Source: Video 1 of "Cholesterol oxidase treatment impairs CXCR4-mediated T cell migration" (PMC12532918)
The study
The authors modify membrane cholesterol in human Jurkat CD4+ T cells with the enzyme cholesterol oxidase, and test how this affects the chemokine receptor CXCR4 and cell responses to its ligand, CXCL12.

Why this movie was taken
It is one example from the chemotaxis assay, most likely the untreated control. Cells were seeded in a fibronectin-coated Ibidi µ-Slide Chemotaxis chamber, with 50 nM CXCL12 added to one reservoir; in the movie the CXCL12 side is at the top. Phase contrast, 10× objective, 37 °C, 5% CO2; no fluorescent marker. Coloured dots and lines are trajectories of selected cells, tracked and overlaid in Fiji; colours only distinguish tracks. The methods give one image every 2 min over 20 h; the movie has 181 frames, so the period shown is uncertain. Playback 15 frames/s. No clock or scale bar.

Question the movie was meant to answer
How do the cells move over time, and does their movement have any relation to the direction of the CXCL12 gradient?

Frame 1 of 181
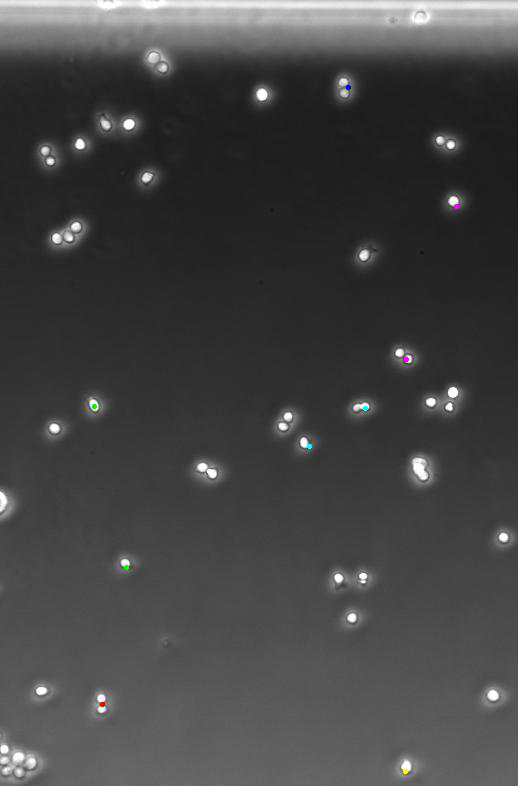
Jurkat CD4+ T cells sit on fibronectin in the narrow channel of a chemotaxis chamber, where CXCL12 should diffuse from the reservoir beyond the bright channel edge and form a gradient across them. CXCL12 binds CXCR4, which signals through Gi; in T cells generally, this activates PI3K and Rac, drives actin assembly at a front, and engages integrins, while myosin II pulls in the rear. A cell steers by comparing receptor occupancy along its length, and membrane cholesterol is thought to support CXCR4 conformation and clustering. The experiment asks whether cells turn this chemical slope into biased movement; this is probably the untreated case.

At the start, most cells are round and strongly phase-bright, so they are thick and little spread, which suggests weak adhesion and little front-rear polarity. A few are elongated or carry a small projection, so some may already be polarising. Many sit in pairs or small clumps; these could be recent daughters or cells sticking together, which one frame cannot separate. The tracked cells, scattered at different distances from the CXCL12 side, have only starting points so far, so neither motility nor directional bias can be judged yet. The gradient itself is invisible.

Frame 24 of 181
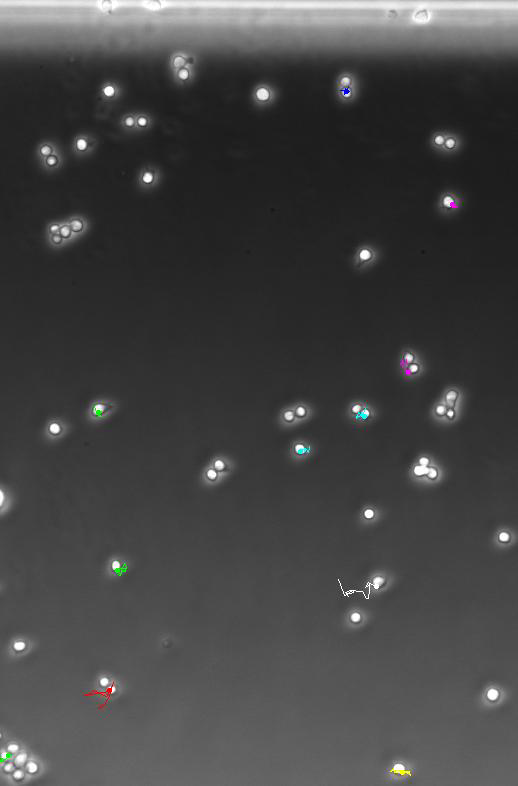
The T cells are motile but mostly make little headway: they extend, pull back and reorient, as expected when actin fronts form briefly and adhesion stays weak. Most tracks are compact tangles less than a few cell diameters across, and the tracked cell near the far side from CXCL12 shuttles sideways. The longest track also runs mainly across the presumed gradient. Its untracked neighbour, however, moves steadily toward CXCL12 by about five cell diameters, and another untracked cell heads that way late in the interval. With two such cells among many that stay put, this could be early chemotaxis or random migration.

Many pairs turn about each other without separating, so cell-cell adhesion probably holds them, and part of their tracked path is rotation or shifting between partners rather than migration.

Two cells nearer the CXCL12 side divide. A large round single cell is two small touching cells by frame 12. The end cell of a chain of three becomes dimmer and larger, shows a straight band across it, almost certainly the metaphase plate, and splits into two by frame 20. Division is therefore one source of the pairs and clumps.

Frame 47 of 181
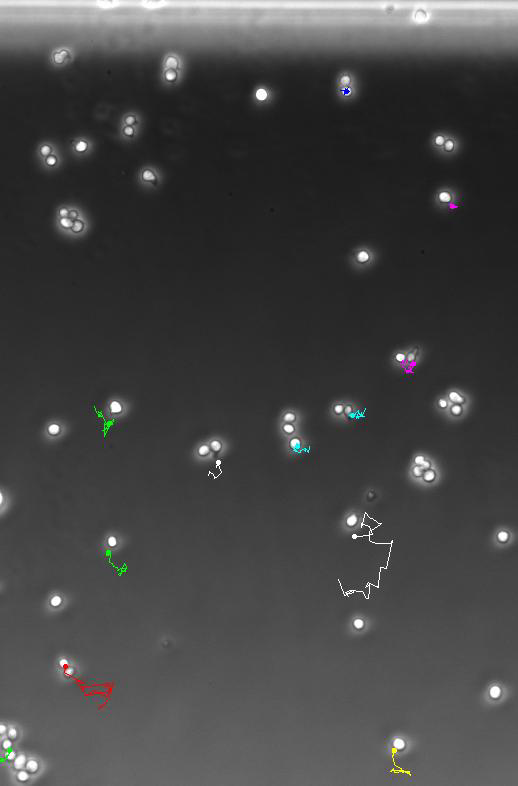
The T cells now show more net movement toward CXCL12, and one run stands out. The cell with the longest track, which earlier moved across the gradient, turns and climbs about six cell diameters toward CXCL12 by frame 38, reaching its round neighbour. It touches that cell, then swings back and loops locally, so the contact may have ended the run. The tracked cell near the far side makes one quick step in the same direction and then barely moves. The red-tracked pair moves mostly sideways with a smaller gain, and an untracked single cell advances obliquely. Many other cells hold position, which argues against stage drift or bulk flow. CXCR4-biased fronts could produce these runs, but so could random walking: another tracked cell reverses with almost no net gain, and one pair shifts mainly sideways.

The neighbour that had been advancing is almost still from about frame 32, then disappears between two successive frames, leaving a small phase-dark body. It does not shrink or bleb first, so it may have detached and left residue; a sudden lysis is also possible. Elsewhere, a pair comes close to a single tracked cell, so contact can also build clumps.

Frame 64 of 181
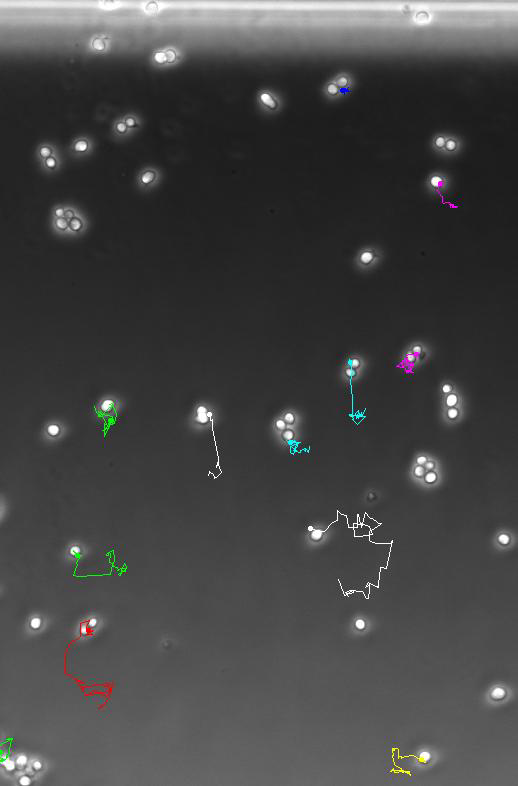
The T cells keep moving in bursts, and more of the larger moves now point toward CXCL12, although the bias is not shared by all. Two tracked pairs in mid-channel each jump about three cell diameters that way within a few frames, at different times, then merely turn in place. The red-tracked pair also climbs before stalling, and a cell nearer the source starts a slower advance. Brief CXCR4-biased actin fronts could explain this, but the abrupt jumps might also include slipping of weakly attached pairs.

Other cells argue against a strong common bias: the longest-tracked cell and the one farthest from CXCL12 move mainly sideways, another backs off and steps sideways before partly recovering, and a round cell near the red-tracked pair shifts away from CXCL12. These different directions make bulk flow unlikely. Clusters rearrange but stay joined, so adhesion may let neighbours carry or restrain each other. The phase-dark body stays inert, consistent with a dead remnant.

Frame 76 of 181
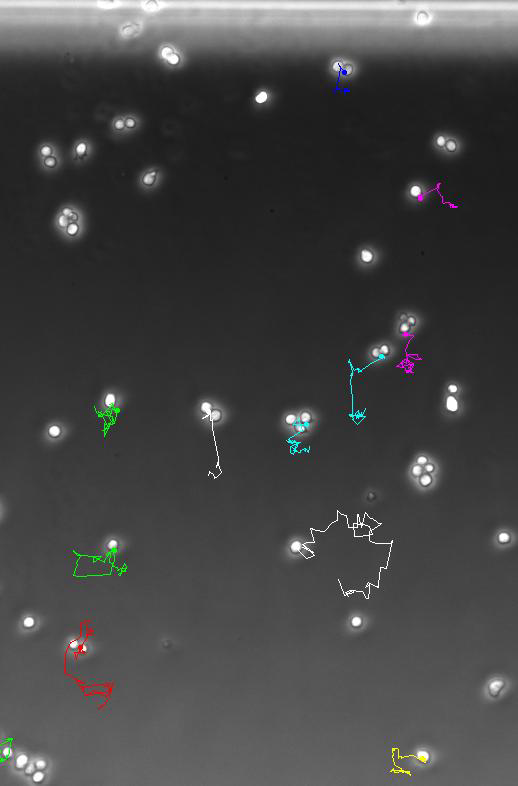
The T cells still move in brief bursts, but the CXCL12-directed gains are not consistently kept. The tracked pair nearest the source steps about two cell diameters toward it and then holds, and the mid-channel group to its right advances stepwise. A neighbouring pair waits, then jumps obliquely up to that group without clearly joining it. Local CXCR4-biased protrusion could explain these moves, though attraction or adhesion between neighbours might redirect the pair.

Against this, the red-tracked pair abruptly gives back part of its climb, the single cell nearer the source steps sideways and slightly away, and the cell above the red pair returns sideways over earlier ground. The longest-tracked cell only loops locally. Such reversals suggest that fronts rarely persist and any gradient bias is weak.

Clusters mainly repack: one chain of three now looks like two bodies, most likely because cells overlap, since fusion or loss is not shown.

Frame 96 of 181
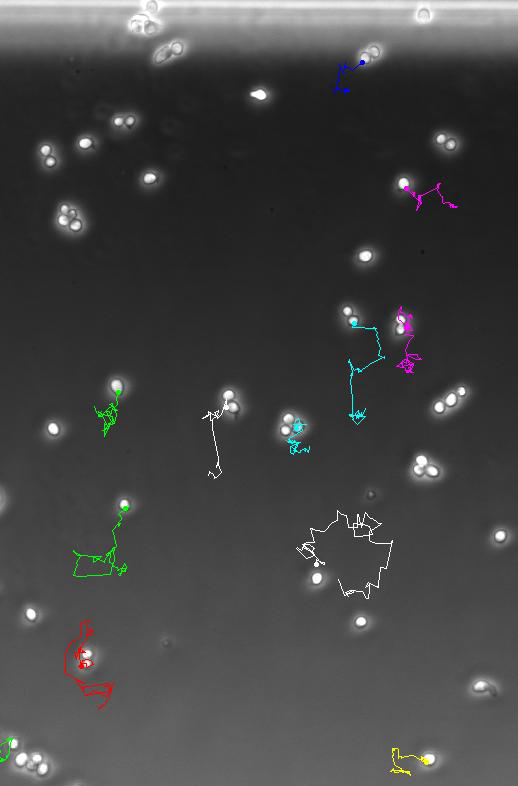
The T cells turn out several longer CXCL12-directed runs in this interval, but still not as a population. The tracked cell that had only shuttled sideways now climbs about three cell diameters, fast at first and then slower, so one cell can switch from unbiased wandering to a directed run. This fits an actin front that CXCR4 signalling happens to stabilise, though a persistent random walk would also produce it. The pair that had jumped up beside the mid-channel group climbs further, then veers sideways away from it, which weakens the idea that neighbours attracted it. The longest-tracked cell instead ends up farther from CXCL12, and the red-tracked pair mainly turns in place.

A few cells elongate, both near the source and in the far half, so polarisation does not need proximity to CXCL12. The chain that had looked like two bodies shows three again, supporting overlap, although a division cannot be excluded.

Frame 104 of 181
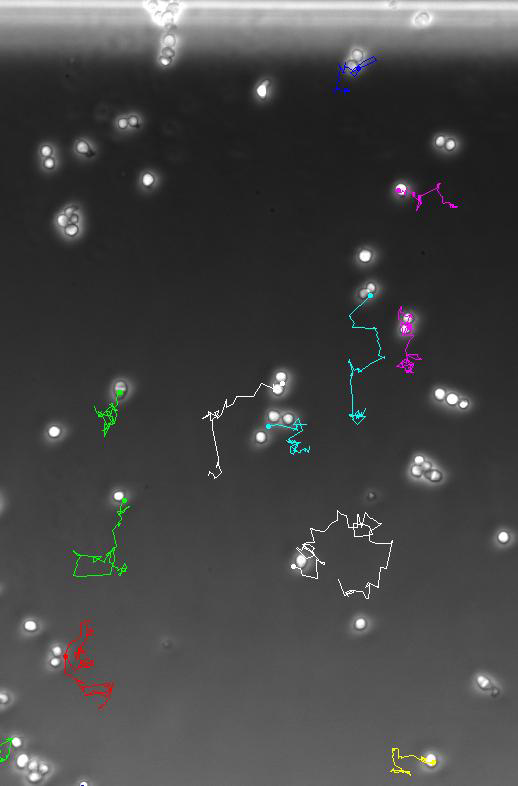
The T cells move mostly sideways now, so the longer CXCL12-directed runs seen earlier are not sustained across the population. The pair that had paused in mid-channel spreads briefly, then travels about four cell diameters, mainly across the presumed gradient, before settling near the clump of three. The red-tracked pair steps sideways late in the interval, and the pair nearest the source slips back. Only the pair that had climbed beside the mid-channel group makes a clear gain, a sudden jump after turning in place. The cell that began a directed run now merely creeps forward.

Two cells have meanwhile left the migrating pool for mitosis. The tracked cell with the small shuttling track is enlarged, nearly stationary and crossed by a bright band, and one cell in the compact mid-channel clump shows the same; the bands are most likely metaphase plates.

The clump of three loosens: one cell spreads outward, then separates from its two neighbours. Its protrusion probably generated enough traction to break weak cell-cell contacts, so at least some clumps are reversible. At the CXCL12-side edge, an elongated group swings into line with a larger clump and appears to touch it; contact could redirect cells there independently of CXCL12.

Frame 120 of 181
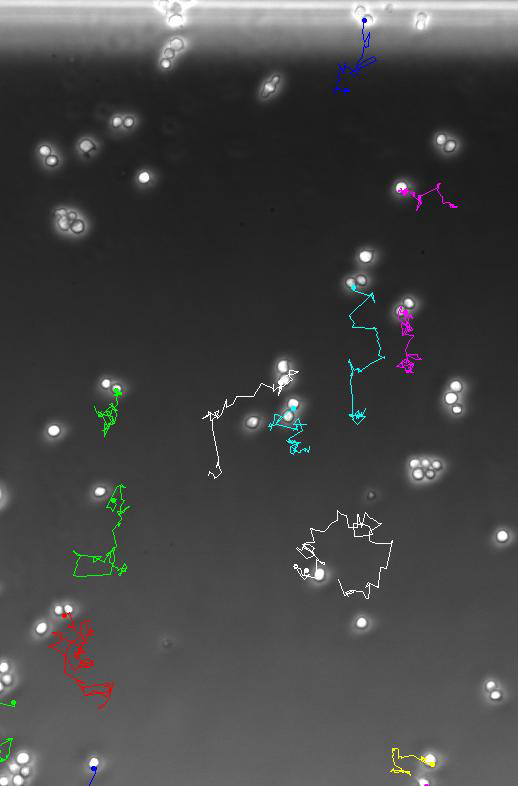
The T cells again produce CXCL12-directed bursts, but only in a minority, and several cells divide. The pair nearest the source makes the clearest run: after a slow start it advances about three cell diameters, then stops at the bright channel edge. The red-tracked pair regains ground in two steps with a slip between them. At the far edge, a newly tracked cell enters heading toward CXCL12. CXCR4-stabilised actin fronts could explain these runs, but random bursts remain possible: the cell that had made the long directed run slips back and then steps sideways, the longest-tracked cell shifts sideways and slightly away, and the cell farthest from CXCL12 stays put.

Both banded mid-channel cells complete division. The one in the compact clump becomes two by frame 108, and the tracked cell with the small shuttling track by 112, its daughters staying in contact and almost in place. On the far side, an elongated untracked cell also becomes two round cells by 120, probably a third division. A dividing cell rounds up and stops steering, so part of a track here reports the cell cycle, not chemotaxis.

At the CXCL12-side edge, the elongated group stays joined to the larger clump for most of the interval and then parts from it.

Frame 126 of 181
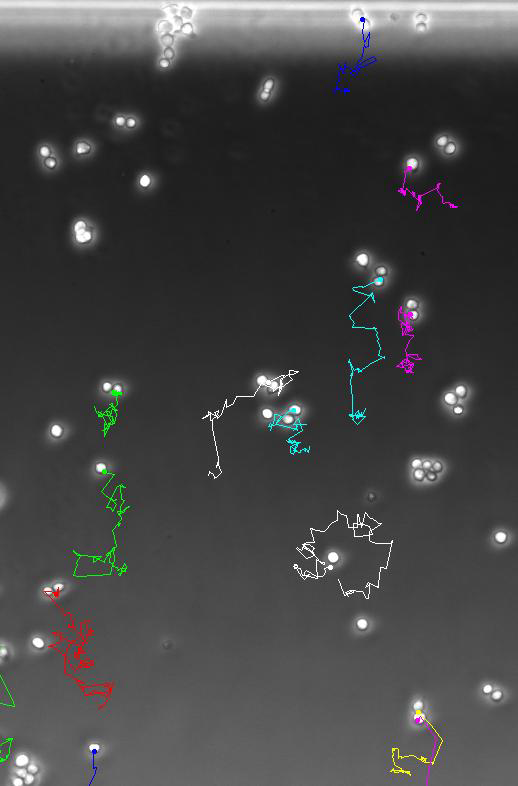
The T cells produce their most widely shared CXCL12-directed movement so far, and it includes cells farthest from the source. There, the nearly stationary tracked cell is met by another entering from the far side; after a short pause in contact, the two travel together about four cell diameters toward CXCL12. Both could be following CXCR4-biased actin fronts, or one could be towing the other through adhesion, so this is not clearly two independent responses. The red-tracked pair makes a quick step the same way and stalls, while the cell that had slipped back after its directed run climbs again, as does a single cell nearer the source.

The bias remains incomplete: the pair with the long mid-channel climb turns, then jumps sideways, another pair swings back, and the red pair's former neighbour moves away from CXCL12, which argues against drift.

Near the source, an elongated cell with a dense central band lengthens and then pinches into two lobes joined by a narrow bridge, so it is dividing rather than polarising toward CXCL12. At the CXCL12-side edge, the larger clump spreads into view and rejoins the elongated group, so their separation was temporary.

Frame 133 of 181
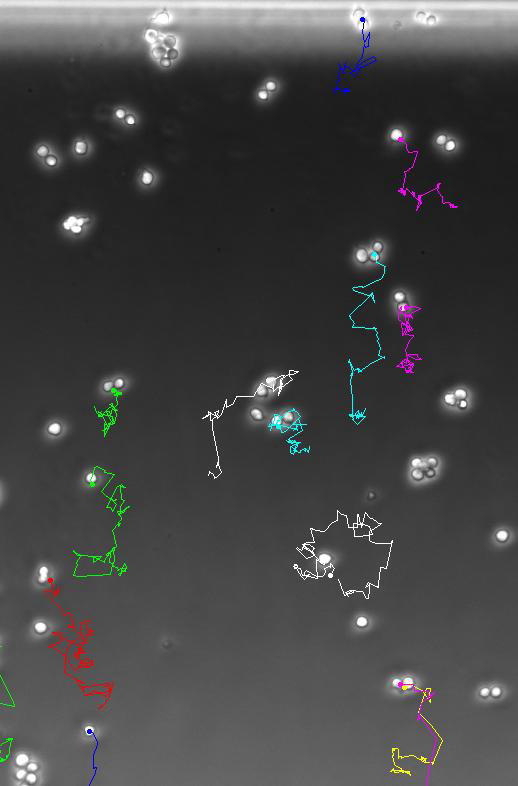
The T cells still gain ground toward CXCL12 in short bursts. The single tracked cell nearer the source climbs about two cell diameters in an early step and a later oblique one, and the cell that entered from the far edge advances by a smaller amount, as does the red-tracked pair. CXCR4-biased fronts remain plausible, but direction is not well kept. The far-side pair formed by contact goes on moving together, then slips back slightly and turns sideways. The cell that had resumed its directed run swings sideways and loses a little ground. The longest-tracked cell has now almost closed a ring, returning near its start, so it has moved far without a lasting directional gain.

Contact also shapes paths. The pair with the long mid-channel climb pivots, lines up against its untracked neighbour, then folds into a compact trio; adhesion probably contributes to that last advance. The pair beside it merely rotates and returns. At the CXCL12-side edge, the trailing chain draws into a rounder clump, suggesting cell-cell adhesion outweighs grip on fibronectin, although one bright cell comes free on the source side at the end.

Near the source, the dividing cell completes its split into two equal round daughters, which stay side by side.

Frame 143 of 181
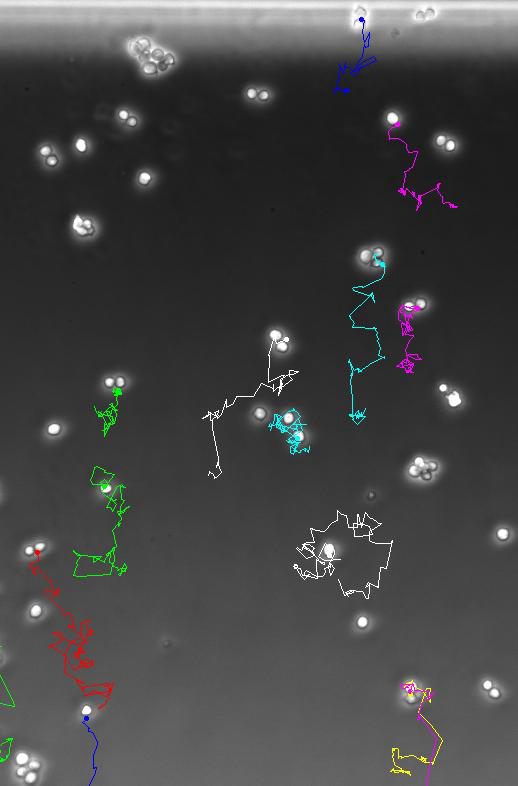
The T cells again make several CXCL12-directed gains, still in bursts. The clearest comes from the mid-channel pair beside the clump of three: spread at first, it rounds up and climbs about three cell diameters, almost all early, then only turns in place. This pair also spread before its earlier sideways run, so spreading may build traction for a burst without fixing its direction. The red-tracked pair climbs more gradually, and its neighbour, the far-edge cell and the single cell nearer the source make smaller advances. This fits weakly CXCR4-biased fronts.

Others do not share it: the cell that made the long directed run steps sideways and slightly away, the far-side pair turns and slips away from CXCL12, and the longest-tracked cell loops locally.

At the CXCL12-side edge, the bright cell that had come free moves off toward the reservoir and leaves view by about frame 137, while the rest of the aggregate stays together and swings slightly away from the source. Leaving the aggregate thus lets one cell go up the presumed gradient, which suggests that adhesion can override individual steering. In a compact mid-channel clump, a small cell or fragment is pushed outward while the rest bunch up.

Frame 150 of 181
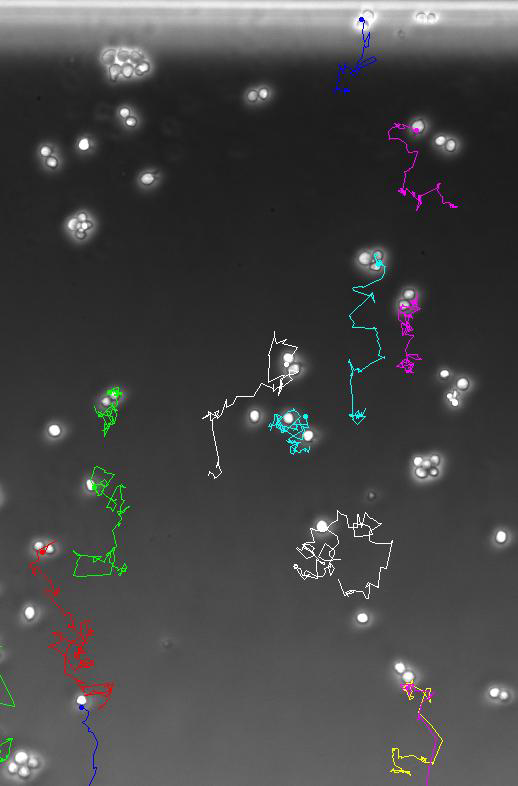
The T cells mostly fail to extend their recent CXCL12-directed gains, so the burst-and-lapse pattern continues. The mid-channel pair that had just climbed turns, then gives back part of its gain. The single cell nearer the source drifts sideways late, ending close to an untracked pair, and the red-tracked pair and its neighbour shift mainly sideways. The daughters of the tracked mid-channel division, still paired, slip about one cell diameter away from CXCL12, and the tracked cell in the loosened clump of three now stands clear of its last partner. Against this trend, the longest-tracked cell steps quickly toward CXCL12. The far-side pair elongates, then moves obliquely that way, as if a new actin front had formed and gained traction. With CXCL12 presumably still present, such differences suggest that each cell's unstable polarity limits directional persistence, although a shallow gradient would look similar.

The mid-channel clump that had bunched up opens, closes and opens again, with a larger cell separating from several small irregular bodies, more likely fragments of a dying cell than whole cells. At the CXCL12-side edge, the aggregate contracts, then broadens and shifts sideways without breaking up, so its cells remain mobile while adhering.

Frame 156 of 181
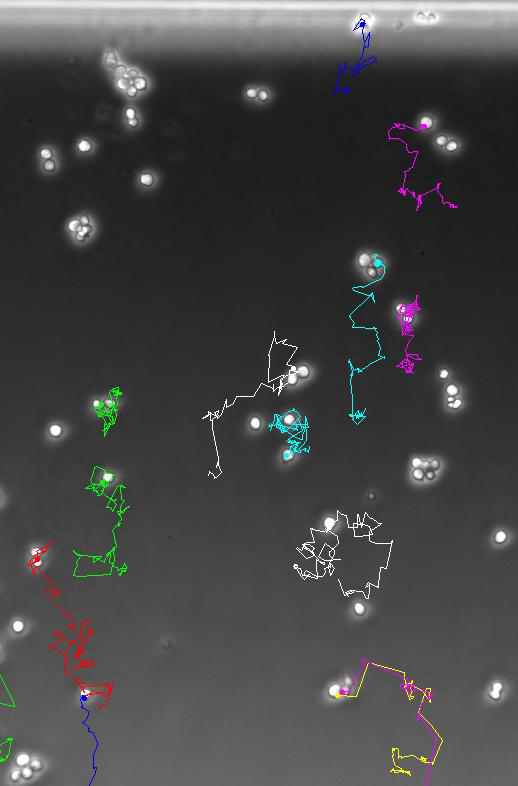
The T cells make almost no headway toward CXCL12 here, and the largest move runs across the presumed gradient. The far-side pair draws into one compact body, probably by overlapping, and quickly shifts sideways. A dim, spread lobe then appears away from CXCL12 and the bright body moves that way past it, ending more than five cell diameters from where it began, with the dimmer part now on its CXCL12-facing side. The lobe could be a new actin front, but it is probably the overlapped partner cell spreading and being passed. Either way, these cells can move strongly without CXCL12 setting the direction.

At the CXCL12-side edge, most of the aggregate contracts away from the source, leaving one long cell trailing but attached. This cell carries a bright band across it by frame 155, probably a metaphase plate, so it may be preparing to divide rather than crawling toward CXCL12. The pair beside the mid-channel trio swings one cell away from CXCL12, the tracked cell of that trio drifts farther from its partner in the same direction, the red-tracked pair turns, and the cell that made the long directed run steps sideways late. The longest-tracked cell only shifts slightly.

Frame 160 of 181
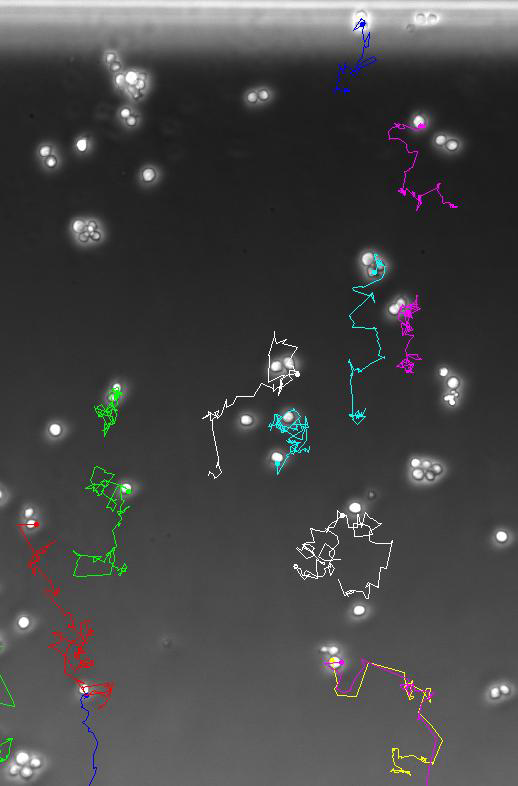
The T cells recover some progress toward CXCL12, again as separate bursts. The red-tracked pair climbs about three cell diameters, fastest at first. The far-side group, having just moved away from CXCL12, reverses: its dimmer part, already on the CXCL12-facing side, leads and the group advances about two to three diameters. This fits a new front, perhaps CXCR4-biased, but that part rounds into a small bright body and then shows as two, so it is probably a smaller partner cell or its fragments moving around the larger one. Track points lag some cells, so I judge from the cells.

Others still disagree. The longest-tracked cell climbs slightly, then jumps sideways; the pair near the clump of three moves mostly sideways; and the cell with the earlier directed run shifts sideways and slightly away. The tracked cell that left the clump of three moves sideways, still apart from its former partner.

At the CXCL12-side edge, the long banded cell stays in place, then splits into two small, equal round cells between frames 159 and 160. This supports reading its band as a metaphase plate, so its shape reflected mitosis and not a failed attempt to migrate.

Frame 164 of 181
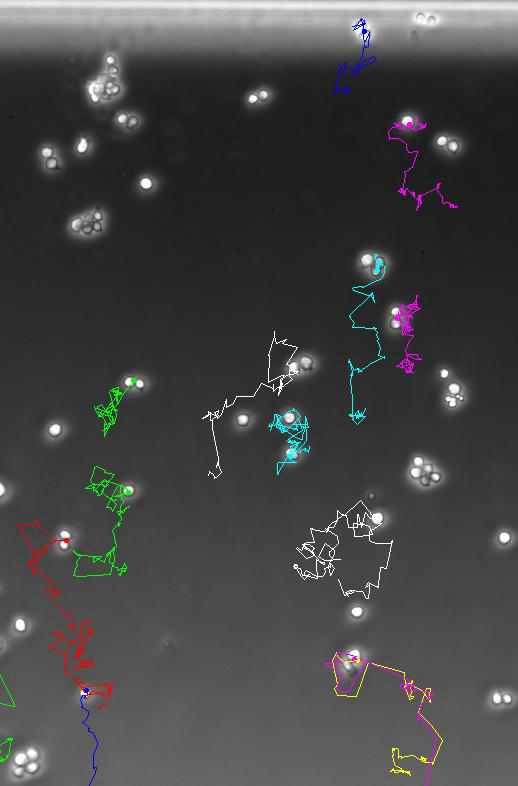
The T cells mostly shift sideways now, so the recent gains toward CXCL12 are not extended. The red-tracked pair, which had just climbed, moves about three cell diameters across the presumed gradient and almost two back. The longest-tracked cell also steps sideways and slightly away, late in the interval. The clearest exception is the paired daughters of the tracked mid-channel division, which swing crosswise and jump obliquely toward CXCL12; part of that move is rotation, but it shows that cells can resume migrating after mitosis while still joined. The far-side group stops advancing, then shifts sideways with its dim part on the side away from CXCL12, so its arrangement has changed sides again.

Nearer the source, several cells put out small points without travelling far. One teardrop-shaped cell even points toward CXCL12 yet stays put, suggesting brief protrusions that win too little grip on fibronectin, although these could also be blebs or retraction tails. The CXCL12-side aggregate, with its new daughters still attached, stretches, rounds up and shifts sideways as a unit, while the tracked cell that left the clump of three moves about one diameter sideways.

